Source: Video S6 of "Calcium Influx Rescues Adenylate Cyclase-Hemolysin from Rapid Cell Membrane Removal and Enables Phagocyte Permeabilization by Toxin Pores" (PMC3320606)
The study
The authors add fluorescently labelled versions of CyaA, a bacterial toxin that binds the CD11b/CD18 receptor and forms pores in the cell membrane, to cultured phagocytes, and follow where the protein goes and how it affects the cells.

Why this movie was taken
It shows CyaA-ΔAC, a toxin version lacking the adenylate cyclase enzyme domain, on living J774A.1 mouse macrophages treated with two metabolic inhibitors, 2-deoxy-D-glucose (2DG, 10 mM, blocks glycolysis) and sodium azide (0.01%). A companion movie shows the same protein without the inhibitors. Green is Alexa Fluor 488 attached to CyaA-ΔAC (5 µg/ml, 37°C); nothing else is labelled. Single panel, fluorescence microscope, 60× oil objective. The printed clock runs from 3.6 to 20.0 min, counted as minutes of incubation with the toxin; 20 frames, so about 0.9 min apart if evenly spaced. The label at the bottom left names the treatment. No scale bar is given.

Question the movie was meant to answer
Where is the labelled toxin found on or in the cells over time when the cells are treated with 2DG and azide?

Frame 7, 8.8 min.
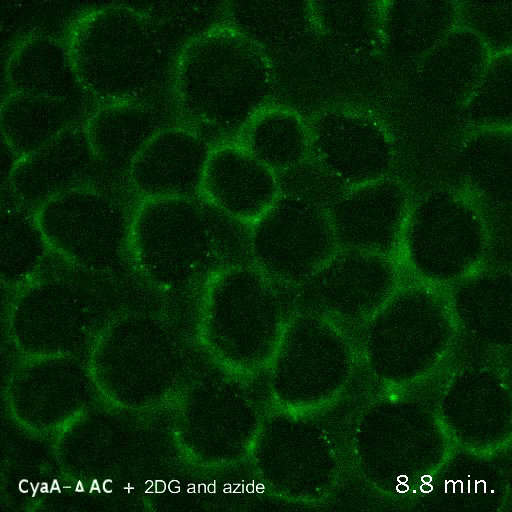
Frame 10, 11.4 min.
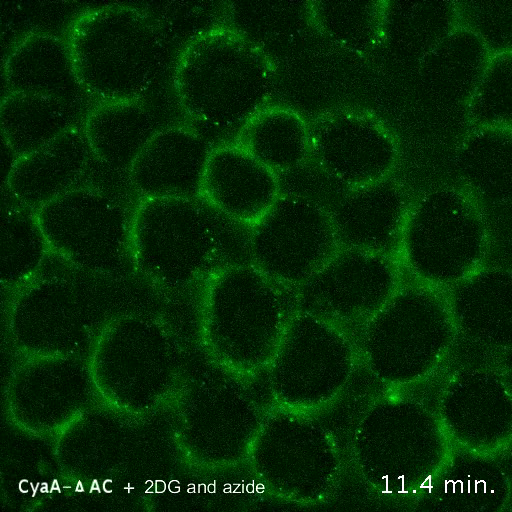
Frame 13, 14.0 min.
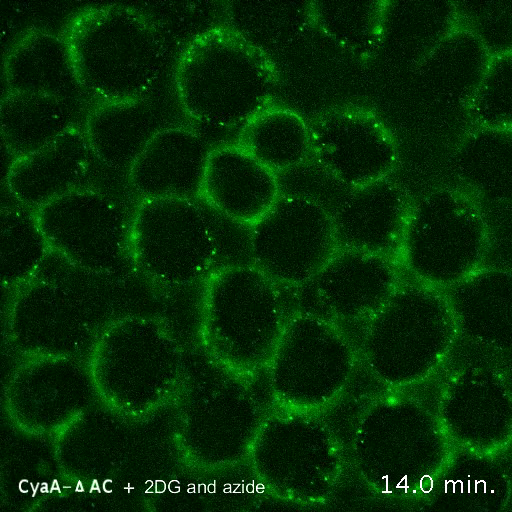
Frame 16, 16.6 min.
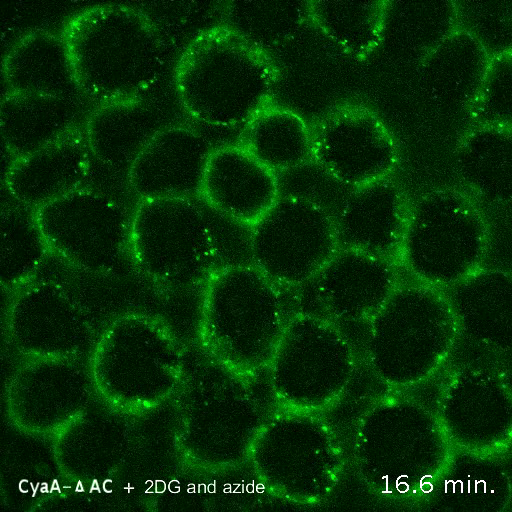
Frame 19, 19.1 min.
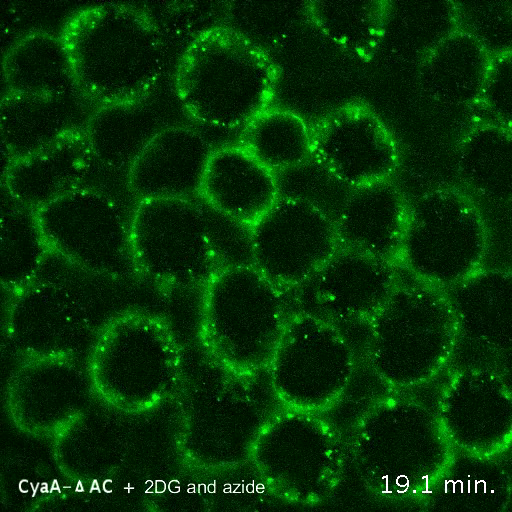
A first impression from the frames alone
Toxin patches keep growing at the periphery of energy-depleted cells, so sorting seems to continue while inward delivery stalls. Seen: fine dots at 8.8 min become more numerous and brighter. From 17.4 to 20.0 min several dot rows become fewer, larger patches, with no plateau by the last frame and no matching pool in the dark centres. Established: budding and inward transport need ATP, GTP and cytoskeletal work, while lateral diffusion in the membrane needs little. Inference: concentrating the toxin may be separable from internalising it, for example by trapping in stalled pits, folds or lipid-driven clusters. Slow shallow endocytosis on residual ATP would look similar, so this could be a delay rather than a block. Focus change may exaggerate the late gain.

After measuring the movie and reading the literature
Toxin dots keep brightening under energy block
In all 12 energy-starved macrophages measured, a bound whooping-cough toxin became more concentrated in dots at the cell edge between 11 and 20 minutes, with few dots further in; the paper's own image and count already show this slow, incomplete uptake.

The tests that would separate gathering toxin from swallowing it cannot be run on this movie: there is one label, one plane, no quencher and no ATP reading. What follows is about 12 outlined cells in one field.

Seen: the dots are real and still increasing at the end. Between frames 10 and 20, dots above a fixed threshold rose in 12 of 12 cells (12.1 to 25.3 per cell), and the share of edge signal held in dots, corrected for each cell's rim brightness, also rose in 12 of 12 (3.9% to 5.5%). They lie within about a pixel of the rim line, typically, and the core does not fill, whereas it does in untreated cells.

Several measurements narrow the claim. The whole rim doubles in brightness, so dot amplitude and size relative to the rim do not increase, and the number of rim dots relative to the rim is flat over the last four intervals. Dots do not become fewer in either named cell; simulated merging would have lowered the count visibly. The onset at 8.8 min coincides with a jump in sharpness. And the rising share in dots is not special to inhibition: it occurs in 7 of 7 untreated cells, at a higher level.

Does delivery stall? Cannot tell. Deep dots are rare (0.2 versus 2.4 per cell untreated). Shallow inner dots rise in 9 of 12 cells, but once the rim is refitted in every frame this is borderline (p=0.052), and the last four intervals alone show no significant rise. Tracking found no inward motion, but found none in untreated cells either, so it decides nothing.

The source paper covers most of this. Fig. 7E appears to crop this field, with its edge dots. Fig. 7F plots a slow rise without plateau, to about 3-4 per cell against about 13, and Fig. 7C leaves about 18% of ATP. Fig. S2 explains that most membrane-hugging dots went uncounted. For intact toxoid the Discussion attributes such dots to inhibited vesicle excision. Elsewhere, cholera toxin B occupies membrane tubules in cells treated with the same two inhibitors. What is left as new is a count of the rim dots.

My reading: slowed endocytosis on residual ATP (about 60%), leaning more on the paper's Fig. 7 than on my own inner-dot count; open, stalled structures as the main source are a serious rival (about 33%). A surface quencher at 20 min would decide. Interest is low because the behaviour is already on show in the paper and the mechanism has precedent.

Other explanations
1. Concentration in stalled, still-open pits, folds or toxin clusters as the main source (about 33%). For: rim dots per cell, relative to rim, are at least as many as untreated (20.8 vs 16.3 at frame 20; one field each) while dots >15 px deep are few (0.2 vs 2.4); dots are sluggish (median step 1.4 vs 3.0 px); cholera toxin B tubules form in 2DG+azide. Against: ATP is reduced, not absent; some inner dots appear; the share of signal in dots is lower than untreated (5.5% vs 9.8%), so concentrating may be impaired too; no raft association under 2DG+azide (Fig. 7G), which argues only against a raft version.
2. Brightening or display scaling (about 4%). For: amplitude/rim and blob area/rim do not rise. Against: share of signal in dots up in 12 of 12 cells after rim normalisation.
3. Focus change (about 3% for the late gain). It contributes to frame 7; after frame 10 rim width changes little, though a small rise over frames 16-20 (6 of 12 up, 1 down, p=0.047) leaves a minor role possible.
Lateral merging is a separate question from source: unlikely as a widespread process, since peaks do not fall; single merges are not excluded.

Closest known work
Nearest: PMC3320606 (opened, source): same movie, rim dots shown and slow rise plotted. Left as new: a count of the excluded rim dots, and the rising share of signal in them (12 of 12 cells, one field). PMC5576516 (opened at relevant passages): COS-7 cells in 2DG + azide show cholera toxin B in plasma-membrane tubules; same inhibitors and principle, different toxin, receptor and cell, tubules not dots. PMC5705955 (opened at keyword passages): Shiga toxin clustering, invagination and scission as separate steps; no energy-depletion match. PMC3044178 (opened at keyword passages): toxin internalised with integrin, cites toxin clusters in erythrocyte membranes; no azide/deoxyglucose match. PMC3772820 (opened by keyword, no match for azide, deoxy, energy, punct, cluster). Antibody patching without capping under azide is recalled only; a check did not retrieve it.

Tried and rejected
Withdrawn: my two-cell claim that dotted rims deepen; it did not hold to frame 20 across 12 cells (5 up, 5 same, 2 down) and partly reflected a moving rim crest. Withdrawn as an independent test: scaling frame 10 to frame 20's rim, because the threshold is itself rim-relative. Narrowed: inner-dot rise, from p=0.011 with a fixed rim to p=0.052 with a refitted one. Inward tracking is uninformative, failing in the untreated control too. Drift and progressive defocus as main causes after frame 10. Widespread merging, with a simulated positive control. Cells 11 and 13 here and 3, 4, 5, 8, 11 in S5 left out for poor outlines. p values treat cells of one field as independent and are not corrected for multiple tests. Video S4 not opened.

